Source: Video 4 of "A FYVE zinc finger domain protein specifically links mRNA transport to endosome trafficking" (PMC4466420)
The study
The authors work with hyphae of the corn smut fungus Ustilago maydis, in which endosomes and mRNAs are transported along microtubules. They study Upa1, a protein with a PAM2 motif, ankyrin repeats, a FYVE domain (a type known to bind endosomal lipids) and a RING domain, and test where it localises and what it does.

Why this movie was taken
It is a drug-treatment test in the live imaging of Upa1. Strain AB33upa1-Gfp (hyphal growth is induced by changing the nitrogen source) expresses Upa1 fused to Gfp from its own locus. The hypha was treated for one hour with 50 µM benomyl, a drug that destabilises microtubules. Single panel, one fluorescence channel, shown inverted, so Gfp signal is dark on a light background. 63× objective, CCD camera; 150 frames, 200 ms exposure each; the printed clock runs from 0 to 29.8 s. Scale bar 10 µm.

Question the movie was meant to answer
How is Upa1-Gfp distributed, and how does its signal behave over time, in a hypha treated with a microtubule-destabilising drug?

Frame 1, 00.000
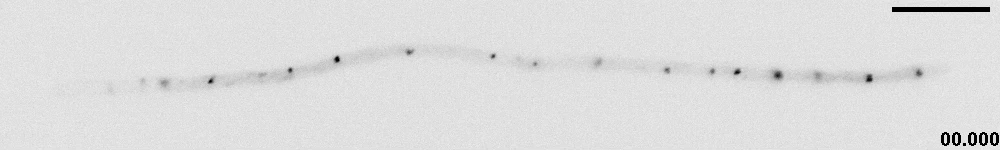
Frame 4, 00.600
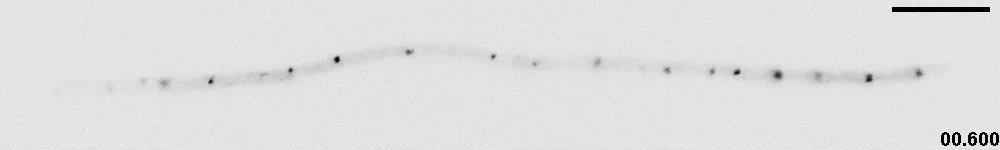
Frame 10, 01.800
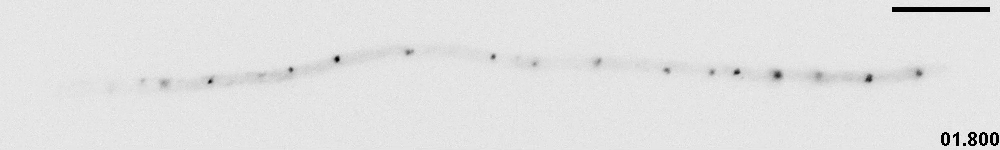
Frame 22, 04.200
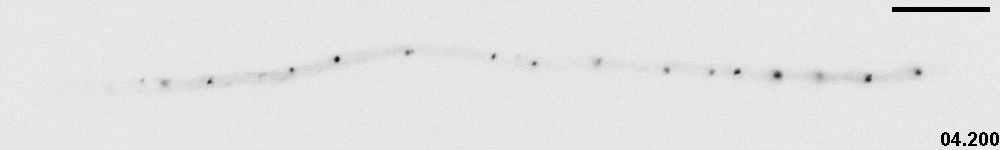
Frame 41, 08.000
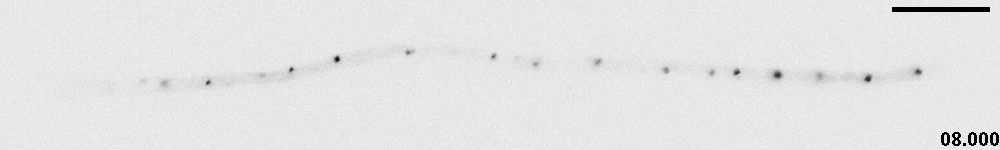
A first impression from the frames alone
Stranded carriers are spaced more evenly than random placement predicts. Seen: reading approximate positions of about 17 carriers (including the faintest countable one at the weak end) from the first sheet gives 16 gaps of roughly 2 to 9 µm, mean about 5 µm. Their coefficient of variation is about 0.35 to 0.4, and stays near 0.4 if two very faint candidate spots are added. No distinct neighbours lie within about 2 µm, although the optics would separate them. Established: independent random placement along a line gives near-exponential gaps with many short ones (coefficient of variation near 1). Inference: nearby carriers may have coalesced into collection points during the hour of benomyl, emptying the gaps, or anchoring sites, nuclei or vacuoles may divide the cytoplasm. It could also be a relic of transport before the drug. This is one cell and my positions are read by eye.

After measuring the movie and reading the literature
Stalled endosomes sit unusually evenly in one hypha
In one fungal thread treated for an hour with a drug that destabilises microtubules, the 17 clearest Upa1-Gfp spots are spaced more evenly than random placement predicts; the cause was not tested and no second comparable cell could be measured properly.

The tests that would settle the cause (a time course from drug addition, more benomyl hyphae with full-depth stacks, a filmed merger) cannot be run on this material. What follows is one cell.

In a benomyl-treated hypha, Upa1-Gfp endosomes no longer shuttle. The first reader noticed even spacing, and the pixels agree. A detector finds 17 clear carriers. Their 16 gaps average 5.0 µm, the shortest is 2.1 µm and the coefficient of variation is 0.355, stable over 30 s. Random spots of the same brightness, rendered and detected the same way, give 0.80±0.18; none of 300 is as even. Optical merging is not enough: a 1.5 µm blind zone leaves P=0.002, a 2 µm zone P=0.017. Most of the effect is a missing class of gaps under about 2 µm.

It is fragile. Removing one carrier can raise the CV to 0.61 and P to 0.07. The brightest 11, and a very permissive detection, are not significantly even. Counting two faint spots and the sub-spots of two carriers gives 0.52, and then P depends on the assumed resolution (0.0075 to 0.22). Four of four non-benomyl movies are near random, but their carriers move or crowd. A second benomyl hypha, printed in Fig 5-figure supplement 3A with another reporter in upa1Δ, gives 0.36-0.57 by eye.

Why might short gaps vanish? Spots are scarcer here: 2.1 per 10 µm against 6.8-7.0 in three untreated movies with the same detector. Residual motion extrapolates to 1.6-2.5 µm in an hour, and carriers that stick on contact would thin to gaps of about 3-6 µm. But such clustering gives a CV near 0.5 and reaches 0.355 in only 0.5-8.5% of runs. Brightness does not grow with territory, spots are not wider, no merger is seen, and without three drifting carriers the predicted gap falls to 2.75 µm. Anchoring sites or luck would also fit. I put clustering at about 40%; it is inference.

The paper prints this hypha as Fig 4C only to show that movement stops. The nearest paper I opened reports that peroxisomes and lipid droplets cluster at the tip after benomyl (PMC4895713), a different outcome. I found no measurement of spacing among stalled endosomes; that measurement in one cell is what remains new.

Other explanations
1. Sampling luck in one post hoc cell: 25%. For: n=1; one deletion can raise P to 0.07; threshold dependent. Against: P<=0.002 for hard cores to 1.5 µm in the 17-spot set, 0/300 rendered nulls, both halves below random.
2. Anchoring sites or compartments (vacuole, cortex, ER) ~5 µm apart: 20%. For: 14 of 17 carriers move <=0.2 µm net in 30 s; CV lower than coalescence predicts. Against: three carriers drift 0.31-0.62 µm; no second label. AB33 hyphae carry a single nucleus (established knowledge), so repeated nuclei are unlikely.
3. Relic of pre-drug transport: 7%. For: early endosomes are described as evenly distributed (PMC5476193). Against: that is uniform density; untreated gaps are near random here.
4. Missed out-of-focus carriers: 7%. For: single plane, faint spots exist, leave-one-out fragility. Against: five faint candidates added still P=0.001.
5. Display, drift or splice artefact: <1%. Bleaching and ~0.05 µm common drift do not change gaps; tracks are continuous.

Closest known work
PMC4895713 (opened; Lin et al. 2016): nearest. U. maydis, benomyl; peroxisomes and lipid droplets cluster at the growing tip by slow actin/myosin-5 drift. Same: organelle position without microtubules. Differs: other organelles, tip clustering, density rather than gap statistics. Left as new: gap regularity of stalled Upa1 endosomes, in one cell.
PMC5476193 (opened): review; early endosomes evenly distributed along microtubules, models including hard-core interaction; motile endosomes, no benomyl gaps.
PMC4148197 (opened): review; endosome tip clusters in dynein/hook mutants; no spacing in passages found.
PMC9249222 (opened): benomyl on Rrm4/Upa1 reporters, S9 Fig with static signals; figure not seen, no spacing in passages found.
PMC5176036, PMC5693997: seen in search only.

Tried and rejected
Flux versus territory: none, weak power. Enlarged spots versus untreated: none. Motion toward nearest neighbour: 11 of 17; the three largest movers all head to the nearer neighbour, too few to count. Gap size versus gap change: rho 0.37, P=0.16. Neighbour displacement correlation: mixed signs. Lag-1 gap correlation 0.25: no evidence of periodicity. Leave-one-out: significance not robust to every deletion. Literature searches for regular organelle spacing and endosome fusion after depolymerisation: nothing on this case.

